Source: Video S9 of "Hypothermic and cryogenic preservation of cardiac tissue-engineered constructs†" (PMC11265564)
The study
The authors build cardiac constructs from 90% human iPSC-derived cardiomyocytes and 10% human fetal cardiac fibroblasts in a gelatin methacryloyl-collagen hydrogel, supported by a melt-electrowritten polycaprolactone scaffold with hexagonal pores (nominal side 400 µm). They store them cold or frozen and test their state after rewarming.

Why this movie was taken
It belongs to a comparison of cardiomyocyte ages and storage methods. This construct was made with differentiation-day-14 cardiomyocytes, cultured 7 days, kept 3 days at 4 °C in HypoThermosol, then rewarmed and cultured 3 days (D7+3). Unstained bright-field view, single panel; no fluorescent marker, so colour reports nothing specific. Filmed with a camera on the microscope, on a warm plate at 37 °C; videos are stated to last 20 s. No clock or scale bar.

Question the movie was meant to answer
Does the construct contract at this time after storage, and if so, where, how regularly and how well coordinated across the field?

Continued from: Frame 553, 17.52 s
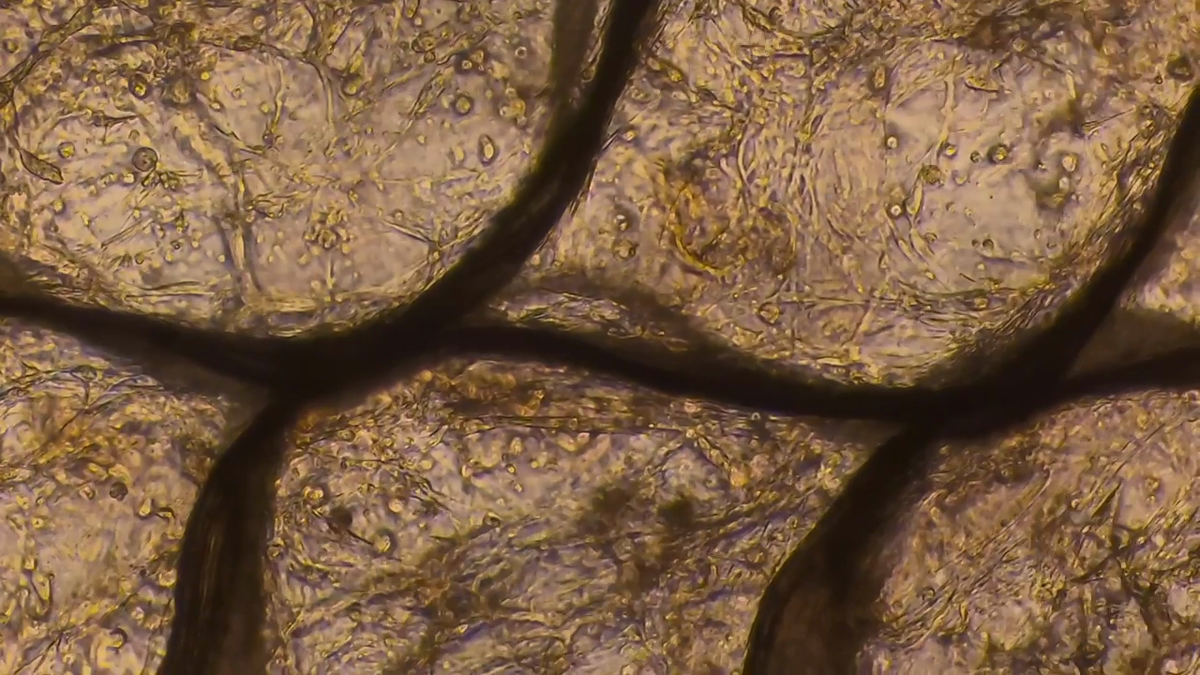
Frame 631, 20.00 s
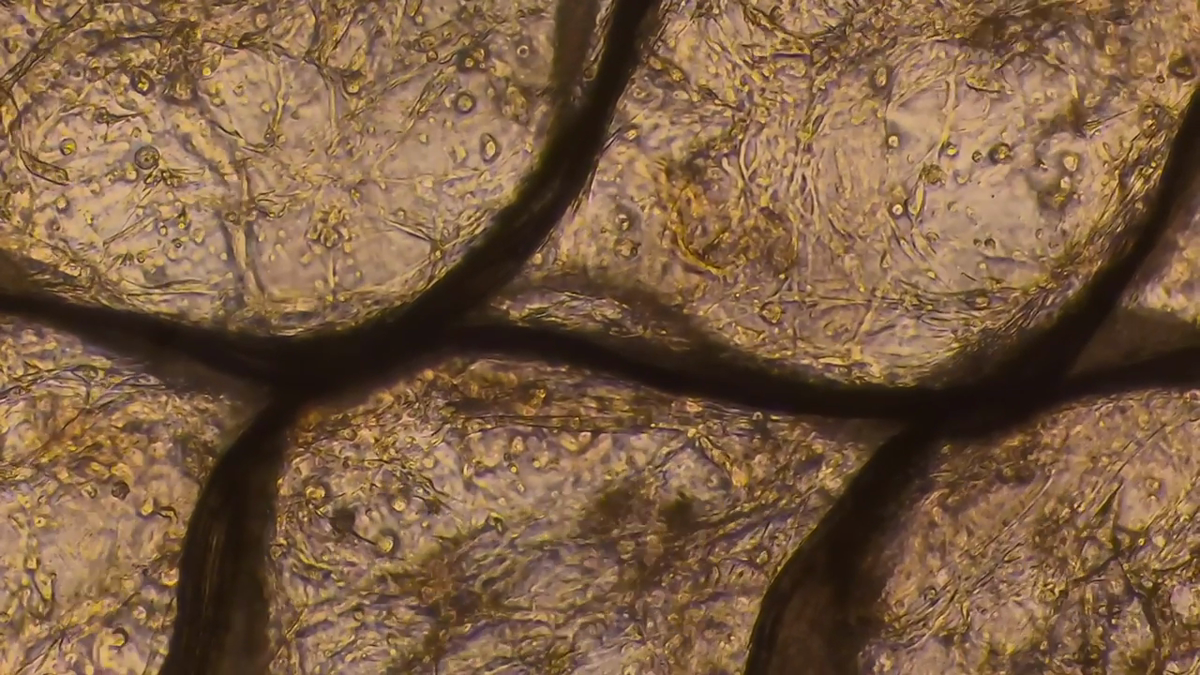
The construct completes the recording with its beat intact, matching a spontaneously active heart tissue whose excitability and calcium cycling survived cold storage, if cardiomyocytes are the source. Cells and struts shift together toward the lower pores by roughly 2.6% of a pore's width between 19.43 and 19.65 s, turn near 19.70 s, return mostly between 19.78 and 19.87 s and are almost still by 20.00 s. The full reach is about 3.3%, close to a fifth less than in the first 12 s. The turn falls about where the rhythm of roughly 102 per minute predicts, so rate is held while stroke size has declined.

The return is again quicker than the outward stroke. Because cardiac shortening is commonly faster than relaxation, the upward stroke may be contraction; the slight shortening of pores at the lower turn argues the other way, so the assignment stays open.

The pores deform a little with each beat and recover, so the tissue here is strained and not just carried. These frames cannot locate the contracting cells or demonstrate electrical coupling. The sideways drift has almost stopped while the beat goes on.

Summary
In engineered heart muscle, pacemaking cardiomyocytes fire, gap junctions spread the current, calcium triggers shortening, and matrix and struts carry the pull. These molecular steps are known from other work; the movie shows only motion. From 0 to 20 s, cells and polycaprolactone struts move to and fro together through 34 cycles averaging about 0.587 s (roughly 102 per minute), with no pause or extra beat. The reach is about 4% of a pore's width for the first 12 s, then falls to about 3.3%. This favours spontaneous beating, implying excitability, calcium cycling and energy supply survived cold storage well enough to support every beat.

Each cycle has a slower stroke toward the lower pores (about 0.34 s) and a faster return (about 0.25 s). The pores also deform slightly: at the lower turn they are about 0.5–1% shorter along the line of travel, and the lower ones are slightly wider across it. The faster upward stroke suggests contraction in that direction and the shortening suggests the opposite, so the assignment is open. Meanwhile the construct drifts sideways by about 8% of a pore's width.

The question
The construct contracts three days after rewarming, as nearly as bright field can show. Vibration is very unlikely: the deformation differs between pores and repeats each beat, and companion movies of unstored and fast-frozen constructs of the same age and day stay still to about 0.1% of a pore's width apart from brief jolts. The rhythm is regular, with intervals varying by about 2%, near the limit of the timing. Where it contracts is only partly answered: tissue in this view is strained, but the shortening could be active here or imposed from outside. Coordination is suggested, not shown. All pores move within about 0.01 s, but excitation at about 0.2 m/s, as in other sheets of these cells (PMC7511828), would cross a field this size in a similar time, and a dragged sheet would look the same. A pre-storage construct of the same cardiomyocyte age beats with smaller displacement, under 1% of a pore's width. Displacement depends on how a sample is held, and each movie shows one field, so none of this measures how much force storage preserved.

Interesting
First, the construct turns by about 1° as it drifts, and the drift slows to near rest by the end while beating continues at the same rate. I am confident of the rotation and slowing, less of the cause. Beats walking a loosely held sample across the dish should have kept it moving, so settling or fluid flow after placement seems likelier. Blocking contraction with blebbistatin while filming would test it.

Second, reach falls by about a fifth after roughly 12 s without a change in rate. I am confident of the fall. Weaker shortening, for example from less calcium released per beat, or altered contact with the dish could explain it. Longer recordings with calcium imaging and the sample fixed at its edges would separate these.

Third, which stroke is contraction matters for reading the beat, and speed and shape disagree. A loosely held sheet can swing or tilt as distant cells pull, which would uncouple local shape from the direction of travel. My confidence in any one reading is low. Wide-field calcium imaging alongside motion tracking would show whether calcium rises before the upward or the downward stroke, and whether cells in these pores are active at all.

